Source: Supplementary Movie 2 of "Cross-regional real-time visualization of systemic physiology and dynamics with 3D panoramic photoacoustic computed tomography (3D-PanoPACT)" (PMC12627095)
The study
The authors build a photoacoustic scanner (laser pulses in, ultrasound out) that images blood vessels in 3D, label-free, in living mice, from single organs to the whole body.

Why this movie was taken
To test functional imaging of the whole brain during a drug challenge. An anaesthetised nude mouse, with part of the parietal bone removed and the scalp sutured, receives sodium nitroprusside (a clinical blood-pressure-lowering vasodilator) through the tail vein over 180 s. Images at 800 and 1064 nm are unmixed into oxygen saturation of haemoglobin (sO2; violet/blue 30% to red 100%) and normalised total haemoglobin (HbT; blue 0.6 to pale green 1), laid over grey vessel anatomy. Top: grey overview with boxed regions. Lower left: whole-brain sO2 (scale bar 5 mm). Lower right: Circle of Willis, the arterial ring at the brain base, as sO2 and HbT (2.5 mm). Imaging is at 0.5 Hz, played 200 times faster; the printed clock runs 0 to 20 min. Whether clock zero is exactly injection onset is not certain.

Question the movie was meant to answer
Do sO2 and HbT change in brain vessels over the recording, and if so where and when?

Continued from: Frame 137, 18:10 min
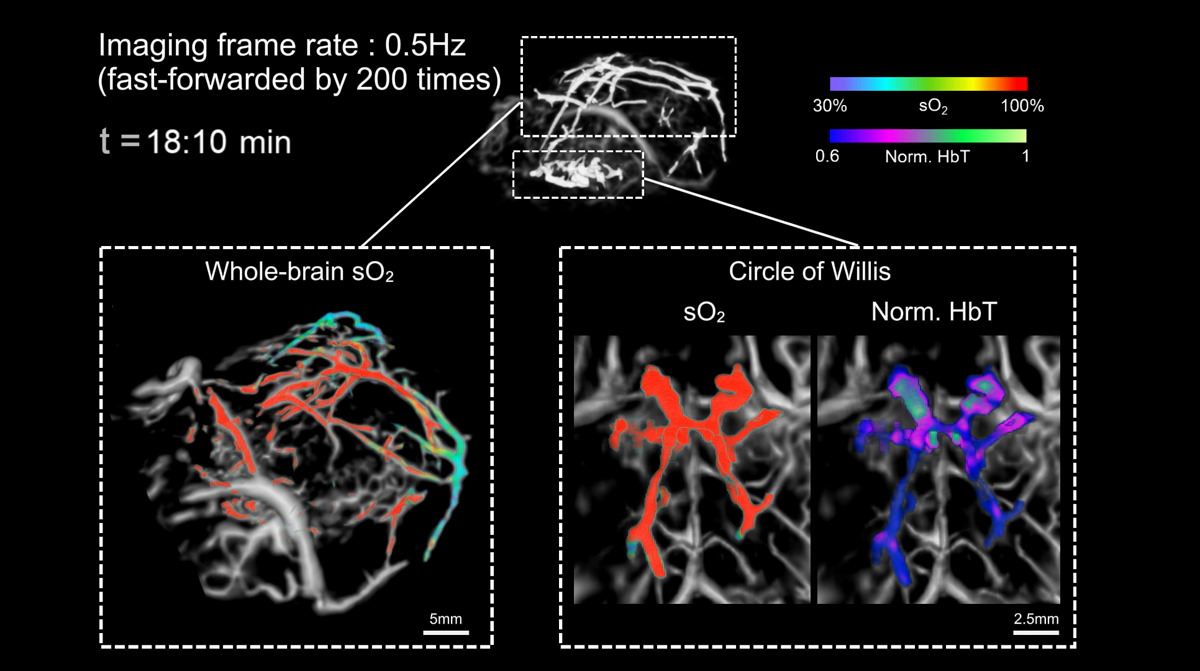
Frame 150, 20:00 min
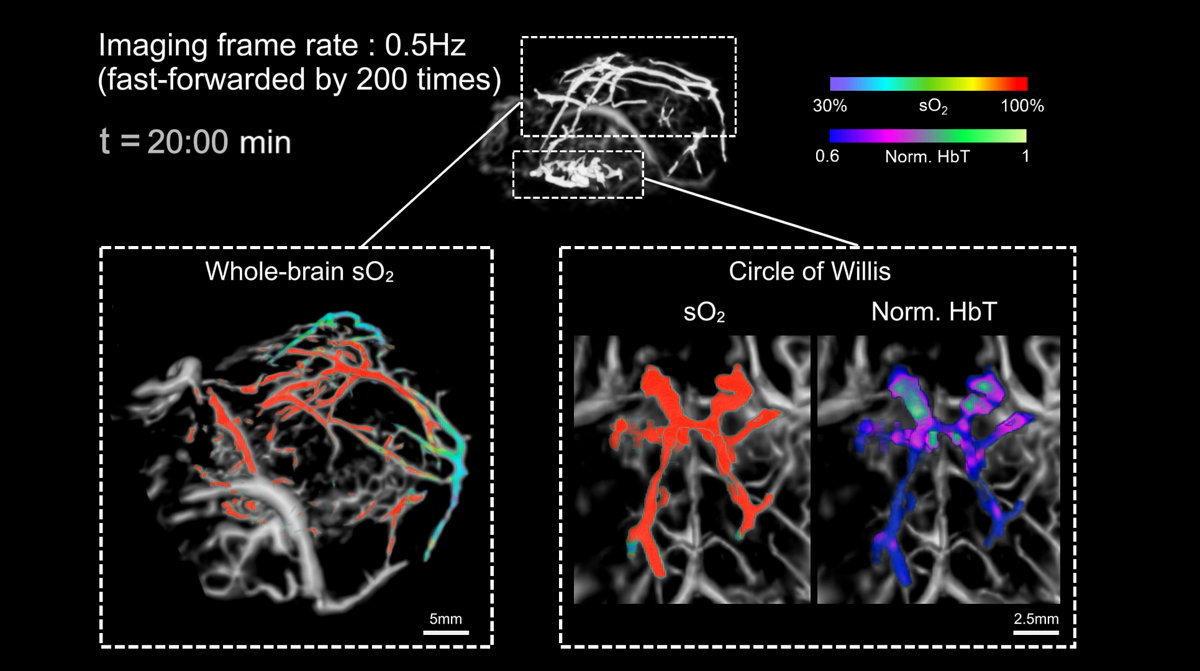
The brain's regional oxygen dip persists to the end of the recording without becoming a second general fall. The outer strand of the peripheral trunk stays near 60% sO2 and the far end near 50%, after a further slip of a few points in the far end, the link between the strands and the long lower branch at about 19:27 that only partly reverses. Persistence makes a momentary unmixing error less likely, though a lasting measurement shift remains possible. The main trunk and the strand running from the crown stay high.

These vessels end close to where they began: the outer strand, far end and crown edge are all within a few points of their 00:00 values. In most of this territory, extraction has therefore probably returned to its starting level after a period below it. Only the long lower branch, about 6 points under its start, suggests slightly higher extraction.

The Circle of Willis keeps near-ceiling sO2 and almost level HbT, so there is no sign of renewed basal emptying or poorer lung loading. Across the movie, basal HbT fell first and refilled from about 6 min, while superficial sO2 rose slightly until about 3 min, reached its low from about 6 to 8 min, recovered by about 10 min and overshot in the peripheral trunk. That order fits transient hypotension followed by restored flow, but neither pressure nor flow was measured.

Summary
Arteries at the brain base feed the Circle of Willis, which distributes oxygenated blood to tissue; veins drain what remains. Nitroprusside releases nitric oxide, relaxing vascular muscle and normally lowering arterial pressure. In the first three minutes superficial sO2 rose slightly where the scale leaves room to see it, while the Circle's HbT edged up and then, from about 01:30, fell until about 04:30. The Circle's long limbs lost oxygen from about 02:30, were lowest near 04:30 and recovered by about 06:10, while its centre stayed near 100%. The superficial vessels, probably mostly veins, turned downward at 03:20 and stayed lowest from 06:08 to about 08:00, when the main trunk near the crown read about 58%. The Circle's HbT rose sharply at 06:08, in the same step as the last superficial fall. Superficial sO2 began recovering by about 09:05, returned to or above its start by 10:09, and overshot in the peripheral trunk until about 18 min, when part of that trunk returned to its starting level. The likeliest account is brief preserved or raised flow, then reduced flow with greater oxygen extraction, then restored delivery with an overshoot. Pressure and flow were not measured. Earlier work in mice reported the same core response to nitroprusside: low pressure, dilated large vessels, narrowed microvessels, and a larger sO2 fall in veins than in arteries (PMC9110749).

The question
Yes: both signals change, and the movie answers where and when clearly for sO2, partly for HbT. Comparing 00:00, 07:13 and 10:57 shows the large fall and recovery of superficial sO2, while some deeper vessels stay near 100%. At 04:32 the Circle's limbs show a separate, earlier dip, gone by 07:13. HbT falls by about 0.03–0.08 in the Circle's branch ends, lateral branches and central junctions by 04:32, is nearly refilled by 08:00, drops again at 10:57 and then stays level; most of these segments end slightly below their start. The whole-brain map refreshes only about every half minute and the Circle about every 20 s, so steps cannot be timed more finely. The grey anatomy is a fixed background and reports no change in vessel calibre. Whole-brain HbT is not shown, and capped scales hide some changes. Without a vehicle control or certain injection time, the drug's causal role is only partly established.

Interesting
1. The Circle refills and regains oxygen while superficial vessels are still desaturating (05:52–06:08). Large arteries may stay dilated while microvessels narrow, as seen in mice (PMC9110749). However, two-wavelength readings at depth depend on the blood the light crosses first (PMC13334587), so surface desaturation could raise the Circle's apparent HbT. Two points weaken that as the whole story: both signals fell together before 05:00, and the large surface recovery at 10:09 left HbT nearly unchanged. The order is fairly certain, the mechanism is not; recording arterial pressure and cortical flow, with light-corrected unmixing, would test it.

2. The upper peripheral trunk starts near 64% sO2, falls to about 46%, then stays near 90% from 10:57 to about 17:30. This could be a flow overshoot after hypotension. At 18:10 its outer strand falls back to its starting level while the parallel strand from the crown stays high, which argues against a brain-wide cause for the late change. Confidence is moderate for the pattern and low for the cause. Repeated animals, vehicle infusion and flow imaging would help.

3. The crown trunk starts near 100%, unusually high for a vein, then falls to mid-range. High inspired oxygen or unmixing bias could raise venous readings; if the trunk is an artery, poorer arterial oxygenation becomes more plausible. The scalp was in place, so some superficial vessels may not drain brain at all, and in people scalp oxygen falls more than brain oxygen during brief hypotension (PMC10241370). Confidence in the trunk's identity is low. Artery–vein mapping, blood-gas sampling and additional wavelengths would resolve this.

